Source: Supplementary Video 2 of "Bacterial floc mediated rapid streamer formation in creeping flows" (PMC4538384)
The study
The authors pump Pseudomonas fluorescens CHA0 culture, containing planktonic cells and pre-formed flocs (cell aggregates in extracellular polymer, EPS), through a PDMS microchannel with a staggered grid of micropillars (50 µm diameter, 75 µm spacing, channel height 50 µm) at very low Reynolds number. They study streamers, filaments of cells and EPS tethered to solid surfaces and suspended in the liquid.

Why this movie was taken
To follow streamers over a time longer than they take to form but before the device clogs. The bacteria express GFP, but only a red signal is seen here: 200 nm amine-coated polystyrene beads, which embed in the EPS and serve as tracers. Single panel; the pillars are not labelled. A white ellipse marks one region; the text does not say what it encloses. The printed clock (h:min:s, then a sub-second field) runs from 12 min 0 s to 17 min 36 s, about 3 s per frame; playback is sped up 32x. Scale bar 50 µm. The flow rate for this clip is not stated.

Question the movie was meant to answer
How does the bead-labelled streamer material behave over several minutes under flow?

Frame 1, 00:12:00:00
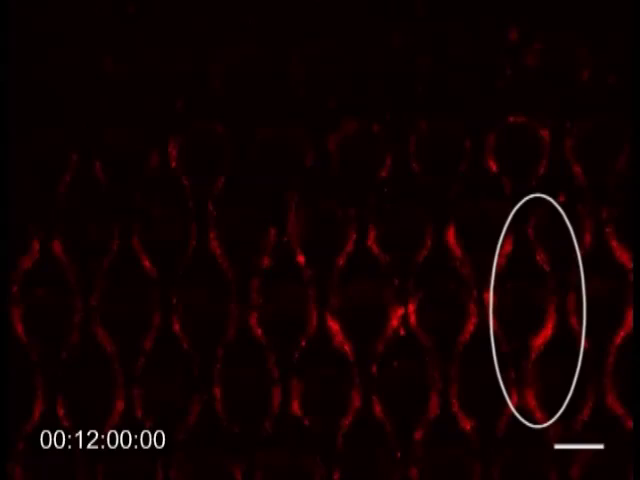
Pseudomonas fluorescens cells and the flocs they have already built are being pumped past a staggered grid of micropillars. The cells secrete EPS, a hydrated polymer matrix that in bacteria generally holds polysaccharide, protein and extracellular DNA and behaves viscoelastically: it stretches elastically at first, then creeps or yields under sustained load. A floc that sticks to a pillar can therefore be drawn out by fluid drag into a streamer, much faster than cells could grow one. The amine-coated beads lodge in this matrix, probably helped by their positive charge, so their signal reports where EPS has trapped tracer; the cells themselves are not seen. The movie asks whether the tethered material holds, stretches, grows or breaks over minutes.

By 12 minutes the streamers are already established. Bead-laden EPS hugs the pillar flanks and runs on as thin, curved strands between successive rows, so material anchored on one pillar seems to reach the next along the winding flow paths. The matrix is uneven: strands inside the ellipse carry thick, bead-rich segments joined by faint, thinner stretches, perhaps captured flocs with drawn-out polymer between them. The channels between strands remain dark, consistent with a device not yet clogged. A still frame cannot show flow direction, though the strands suggest it follows their long axis.

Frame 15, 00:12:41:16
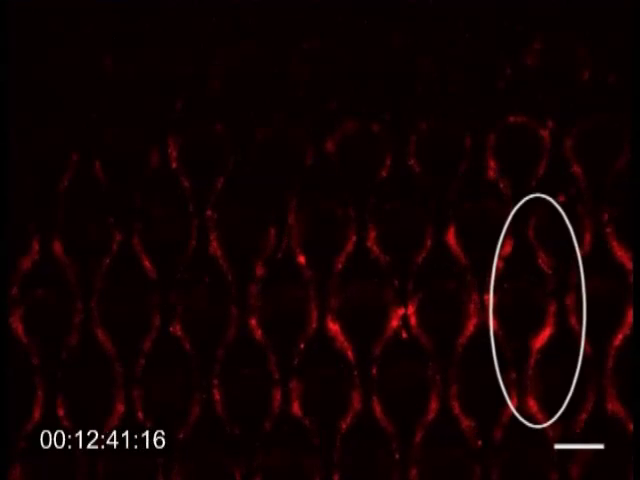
The streamer network mostly holds its shape through these 41 s, so the EPS carries the fluid drag with little net deformation, but it is not fully at rest. The bead-rich segments stay within a few micrometres of their original positions and no strand clearly breaks, as expected of a firmly anchored, cross-linked matrix. Slow creep is nevertheless resolvable: in the ellipse, the beads at the end of the upper strand and the thin material below the thick mass edge along by about 2 µm, and many strands farther along the array do the same.

Between about 12:12 and 12:15 many strands slip back together by up to about 2 µm, opposite to the creep, while the sparse rows at the other end of the array stay put. A small elastic recoil during a brief dip in drag would do this, though the shift is close to the resolution limit.

Below the thick mass, the faint stretch becomes a thin beaded thread, perhaps polymer drawn from the mass or newly trapped tracer. The bead signal among the dense rows rises by roughly a tenth; an anchored strand in the sparse rows brightens too, so this early rise does not by itself show floc capture. The channels remain open.

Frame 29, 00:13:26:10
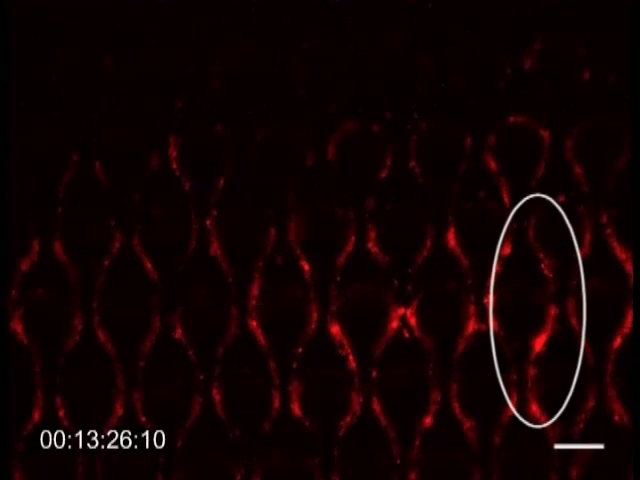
The streamer matrix creeps: anchored material stays put while suspended segments are carried along their strands, and much of the movement comes in small steps shared by many strands. Inside the ellipse, the bead-rich mass moves by several micrometres over 45 s toward its lower end. A bead cluster on a strand farther along the array, and the tip of a thick segment, shift the same way, while the bright junction between two pillars stays almost still. This common direction probably marks downstream.

Separate strands advance together at about 12:41-12:44 and again at 13:13-13:23, while the sparse upstream rows do not move; part of the first step reverses within the next 3 s. Shared steps suggest small changes in flow, and the partial return suggests that some of the stretch is elastic. The rest accumulates, as it would if weak cross-links break and re-form under sustained drag, which in viscoelastic networks permits flow without rupture.

Just beside the ellipse, a faint bead-labelled bridge becomes clearer between neighbouring strands, perhaps a captured floc or EPS drawn into focus. On the pillar flank above, beads now extend farther toward the next row, suggesting local elongation or added material.

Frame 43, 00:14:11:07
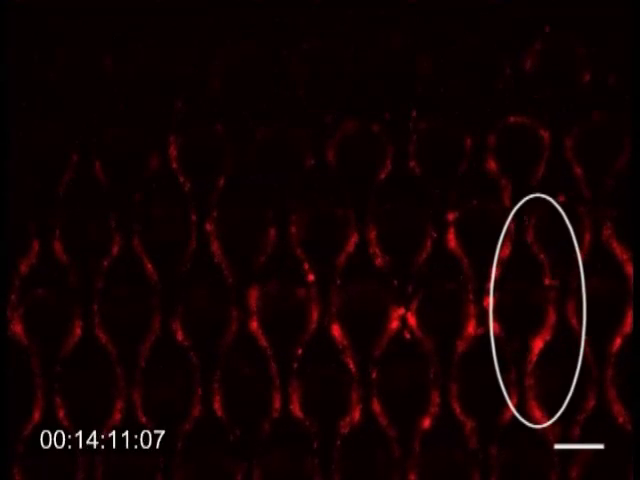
The streamers show slow creep, a shared surge followed by partial recoil, and abrupt local gain or loss of material. Between about 13:42 and 13:52 many separate strands advance together; a bead on the thin bridge below the ellipse's thick mass runs about 13 µm downstream, then in the next few seconds returns 6-8 µm. Most other strands also step back by a micrometre or so at 13:52-13:55, while the sparse upstream rows stay still. The likeliest cause is a brief rise and fall in flow, with stretched EPS recovering part of its extension elastically and keeping the rest; the flow itself is not recorded.

Over the whole interval the lower tip of the beaded strand in the ellipse moves on by roughly 10 µm, and a bead several pillars away travels slightly farther, while the bright junction stays fixed.

At 13:52-13:55 a compact bead cluster appears at the upstream end of a thick pillar-flank segment beside the ellipse, and stays. That is too fast for growth and probably reflects a passing floc caught on sticky EPS. About 10 s earlier, as the surge begins, another strand loses signal just upstream of a bright, blunt-ended segment and does not regain it. This could be local necking or partial failure, though bead-poor polymer may still span the gap.

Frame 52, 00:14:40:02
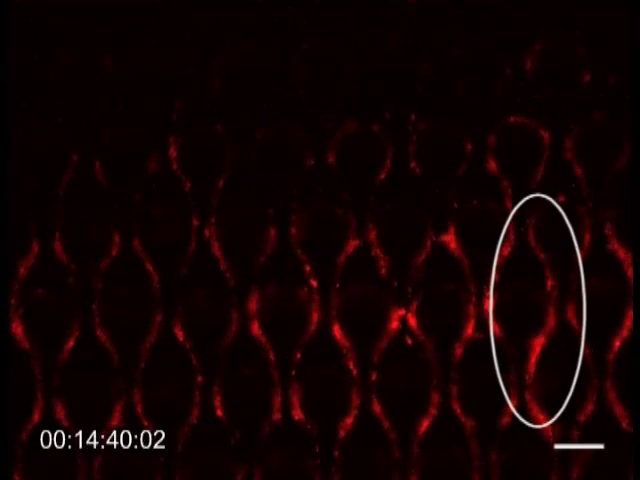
Two streamer ends slump onto their pillars while slow creep continues. Between about 14:30 and 14:37, the segment beside the ellipse that gained a cluster at 13:52-13:55 drops its upstream tip by roughly 10 µm and drapes it sideways across the upstream face of the pillar, nearly joining the strands on both flanks. The upper end of a strand on the neighbouring pillar had flattened in a smaller way a few seconds earlier, at 14:24-14:27, when many strands took a small shared step downstream.

Such a quick slump probably means that the EPS holding the end upright slackened, so that drag folded it onto the pillar. A faint strand from the row above still reaches the draped mass afterwards, so its tether seems to have paid out or partly yielded instead of parting completely. A passing floc or local flow change could also have pushed the end over. The captured cluster is now merged into the folded mass.

Inside the ellipse, the thick mass becomes longer and slimmer, and the beaded strand above it advances several micrometres, supporting continued viscous extension. The bright junction stays fixed, so anchorage there holds despite the nearby rearrangement.

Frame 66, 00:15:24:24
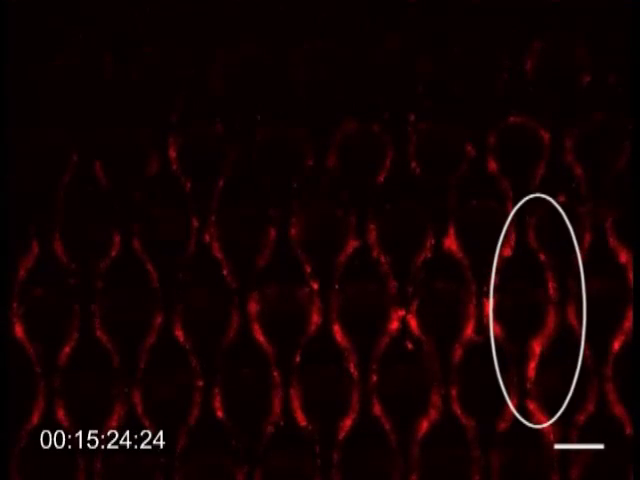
The streamers keep creeping under drag, in small steps shared between strands, and the network shows no second abrupt collapse. Inside the ellipse, the thick mass becomes slimmer, its densest beads spread into the lower part, and its tip moves roughly 10 µm farther downstream. The bead-poor gap below it is carried along with it and is no fainter than before, so the mass is drawing out without a visibly weakening neck. The beads on the strand above advance about 5 µm. A beaded strand feeding toward the bright junction also lengthens by roughly 10 µm, while the junction itself holds.

From about 15:00, the folded mass beside the ellipse gathers into a firmer peak pointing upstream, and its connection across the pillar's upstream face weakens. The faint strand reaching it from the row above becomes slightly clearer over the same period. A tether that had slackened and is now being pulled taut would explain both, and captured EPS strands or tracer could add to its signal.

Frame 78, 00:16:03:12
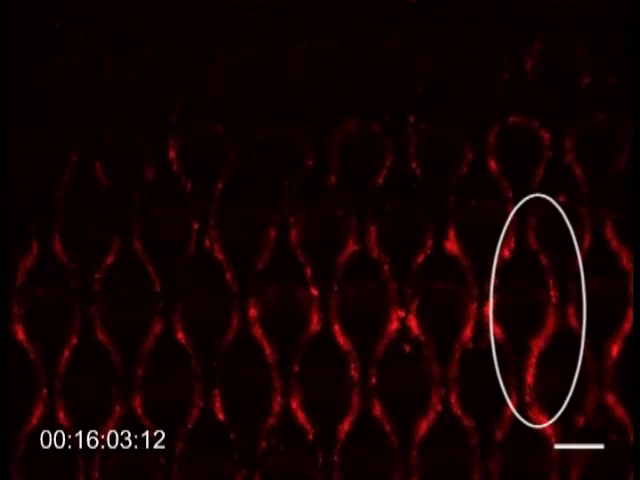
The streamer inside the ellipse keeps drawing out without a visible break. Its thick mass becomes slimmer and more even, the densest bead patch spreads along its length, and its downstream tip advances by roughly 10 µm in 39 s, while the beads on the strand above move only a few micrometres. This unequal displacement is what stretching would produce, since sliding as a unit would carry them equally far. The bead-poor gap to the segment below fills as the mass extends into it.

Much of the advance is not smooth. At about 15:44-15:47 most strands across the dense rows step downstream together, by about 1 µm on average and up to 4 µm, while the sparse upstream rows stay still. A brief increase in flow is likelier than coincident failures.

One strand does fail locally. Between about 15:57 and 16:03, a flank strand near the edge of the field loses its link to its bead-rich end, which stays behind on the pillar as a separate cluster. The suspended part probably necked and parted, although bead-poor EPS may still join them.

Beside the ellipse, the peak and its faint, slightly clearer tether hold their place, as does the junction between pillars.

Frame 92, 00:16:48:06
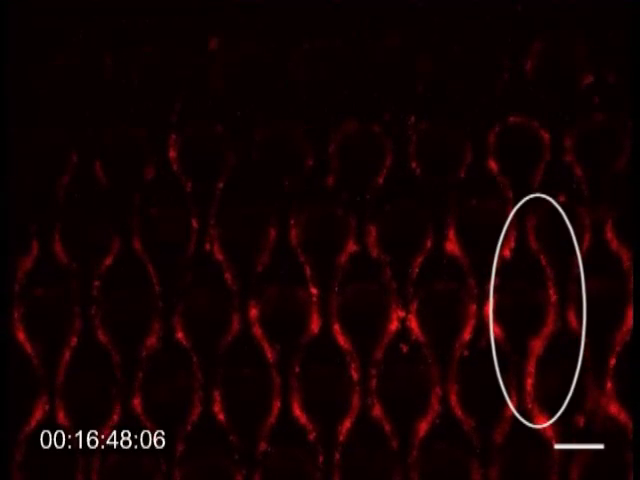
A second part of the streamer network yields, while the strand inside the ellipse only creeps. On the strand just beyond the ellipse, near the edge of the field, the densest bead patch surges about 15 µm downstream between about 16:09 and 16:19, then slows, totalling roughly 30 µm or more by 16:48 as the strand thins and its beads spread out. Its upper EPS has probably yielded and paid out length; a taut link that snapped below it would instead be expected to let it recoil.

The neighbouring flank strand, already parted from its bead cluster, spreads from about 16:06 as a diffuse veil across the upstream face of the pillar below. The cluster stays on the flank. By 16:48 the veil is brighter and meets the upstream end of the segment on the pillar's other flank, so loose EPS seems to have been pressed onto the pillar by the flow.

Many strands also slip back together by about 0.6 µm on average, at 16:03-16:06 and 16:32-16:35, with the upstream rows still. Small elastic recoil as flow dips would explain this.

Inside the ellipse, the thick mass slims and its tip closes onto the segment below. The pillar junction and upstream-pointing peak hold, so failure stays local.

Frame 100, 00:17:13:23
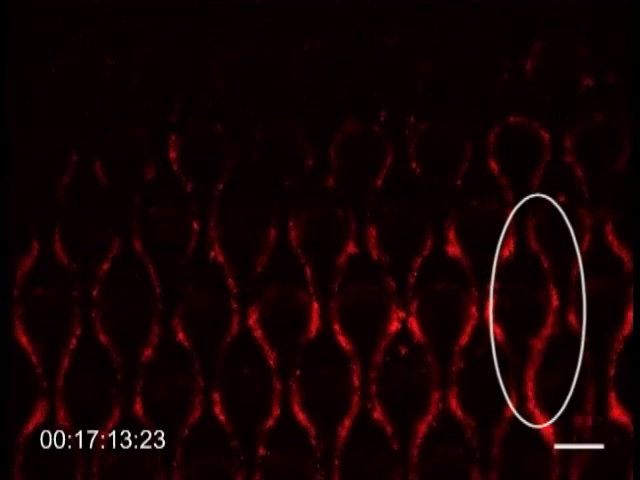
The streamers change little for about 20 s, apart from a small shared slip back at 16:51-16:54, and then surge downstream together between about 17:07 and 17:14. Most strands in the dense rows take part over two successive 3 s steps, by about 1.6 µm on average, and a bead patch several pillars away jumps more than 10 µm, while the sparse upstream rows stay still. Earlier shared steps looked the same but smaller. A brief flow increase is the likeliest common cause, though flow was not recorded.

Near the field edge, the EPS veil across the pillar's upstream face clears in the second step. A thin strand now runs down the near flank toward the bead cluster, which remains, and a compact mass sits on the other flank in line with the strand feeding it. The loose material was probably pulled taut along the streamlines, though some may have detached. That fold was therefore temporary.

In the same steps, the dense part of the ellipse's thick mass shifts downstream and merges more smoothly with the segment below. The pillar junction and upstream-pointing peak keep their places to within a few micrometres, so suspended EPS yields before its anchors do.

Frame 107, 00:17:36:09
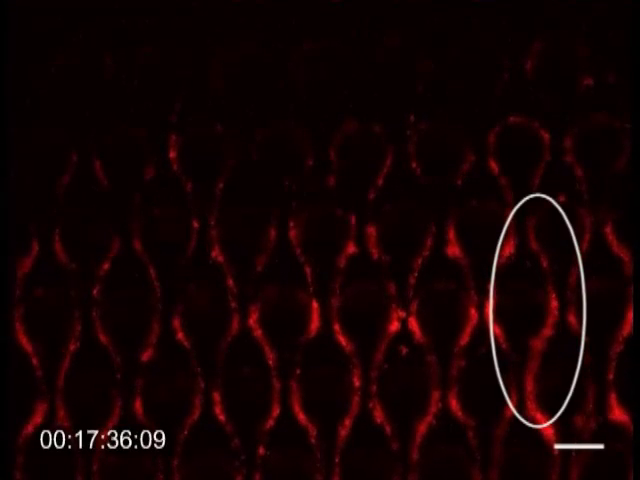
The streamers return to slow, anchored behaviour, with most EPS holding position under drag for the last 22 s. The large displacements of the surge before 17:14 do not reverse: the compact mass near the field edge stays on its flank, and the thick mass in the ellipse stays merged with the segment below. At about 17:23-17:26, however, more than half of the measured strand sites slip back together by around 1 µm, while the most upstream rows stay almost still. A small elastic recoil during a dip in flow would explain this, so most of the surge is lasting displacement and a smaller part is recoverable.

On a pillar one row upstream of the peak beside the ellipse, the bead-labelled flank strand reaches roughly 10 µm farther downstream, and most of this gain appears by about 17:23. Drag is probably drawing out its end, although bead-rich material arriving from upstream could look the same.

The pillar junction stays fixed and the channels remain open. Across the movie, the streamers therefore behave like a viscoelastic material: they creep, advance in shared steps, recoil slightly, and occasionally yield locally while their anchors hold. Full recovery after unloading is not tested here.

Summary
Pseudomonas fluorescens flocs stick to micropillars, and fluid drag draws their EPS into tethered streamers; trapped beads report the matrix, while the cells are unseen. At 12:00 the network is already established but patchy, with bead-rich segments joined by faint stretches. Suspended EPS creeps in one direction, presumably downstream, slightly at first and clearly by 13:26. In the ellipse, the compact mass becomes longer and slimmer, the strand above fills in by 15:24, and by 16:48 the mass meets the segment below. Its leading end has advanced very roughly 35 µm over the movie, around 0.1 µm/s on average. Bead signal in the dense rows rises by about 40% from 13:03, while an anchored upstream strand stays constant, so the streamers gain labelled material.

Faster events interrupt the creep: shared downstream steps with small shared recoils, probable floc capture at 13:52-13:55, a fold onto a pillar at 14:30-14:37, a flank strand parting from its end at 15:57-16:03, a local surge at 16:09-16:19, and a widespread surge at 17:07-17:14. Some folded EPS later becomes taut. The bright pillar junction keeps its place, although it reshapes. The network persists, and open paths remain between strands.

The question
Largely answered. The streamers stay anchored for over five minutes while suspended EPS moves and stretches downstream, with occasional abrupt local rearrangement. Frames 12:00, 13:26, 15:24, 16:48 and 17:36 show this best in the ellipse, where separate bead-rich pieces become a smoother strand. Unequal bead displacements favour flow within the matrix over sliding as a unit, though newly captured material contributes. Small returns, such as a bead advancing 13 µm by 13:52 and then moving back 6-8 µm, suggest an elastic part; most displacement remains, suggesting a strong viscous part. In related bead-labelled streamers, a slow creep stage likewise follows rapid formation, with occasional pauses and sudden resumption before local necking failure [PMC4997318]. Flow is never visibly stopped, its rate is unstated, and bead-poor EPS is invisible, so full elastic recovery and true breakage cannot be measured.

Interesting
First, folded streamer ends can become taut again, as the peak beside the ellipse does by 15:24. A faint strand still reaches it after the fold, so the original tether may only have slackened; re-bonding with passing EPS could add to it. I am fairly sure of the shape change and moderately sure of the tether. Labelling polysaccharide and extracellular DNA during fast imaging would reveal hidden tethers.

Second, separated strands step together many times, most strongly at 13:42-13:52, 15:44-15:47 and 17:07-17:14, and slip back together at 13:52, 16:03, 16:32, 16:51 and 17:23, while the sparse upstream rows stay still. A stage shift would move those rows too. Flow pulses are likely, and syringe pumps are known to pulse at low flow rates [PMC7231304], but the pump used here is not described; a local failure that redirects flow could also couple strands. I am fairly sure of the shared motion and unsure of its source. Record pressure and flow while tracking beads, then apply controlled pulses.

Third, the presumed upstream rows carry sparse signal throughout, while rows farther along carry nearly continuous strands and gain most of the new signal. Upstream material may feed downstream streamers, or fragments may accumulate there. The pattern is clear, but illumination or focus could contribute to the initial difference. Image the whole array with uniform illumination and depth, and follow photoconverted cells.

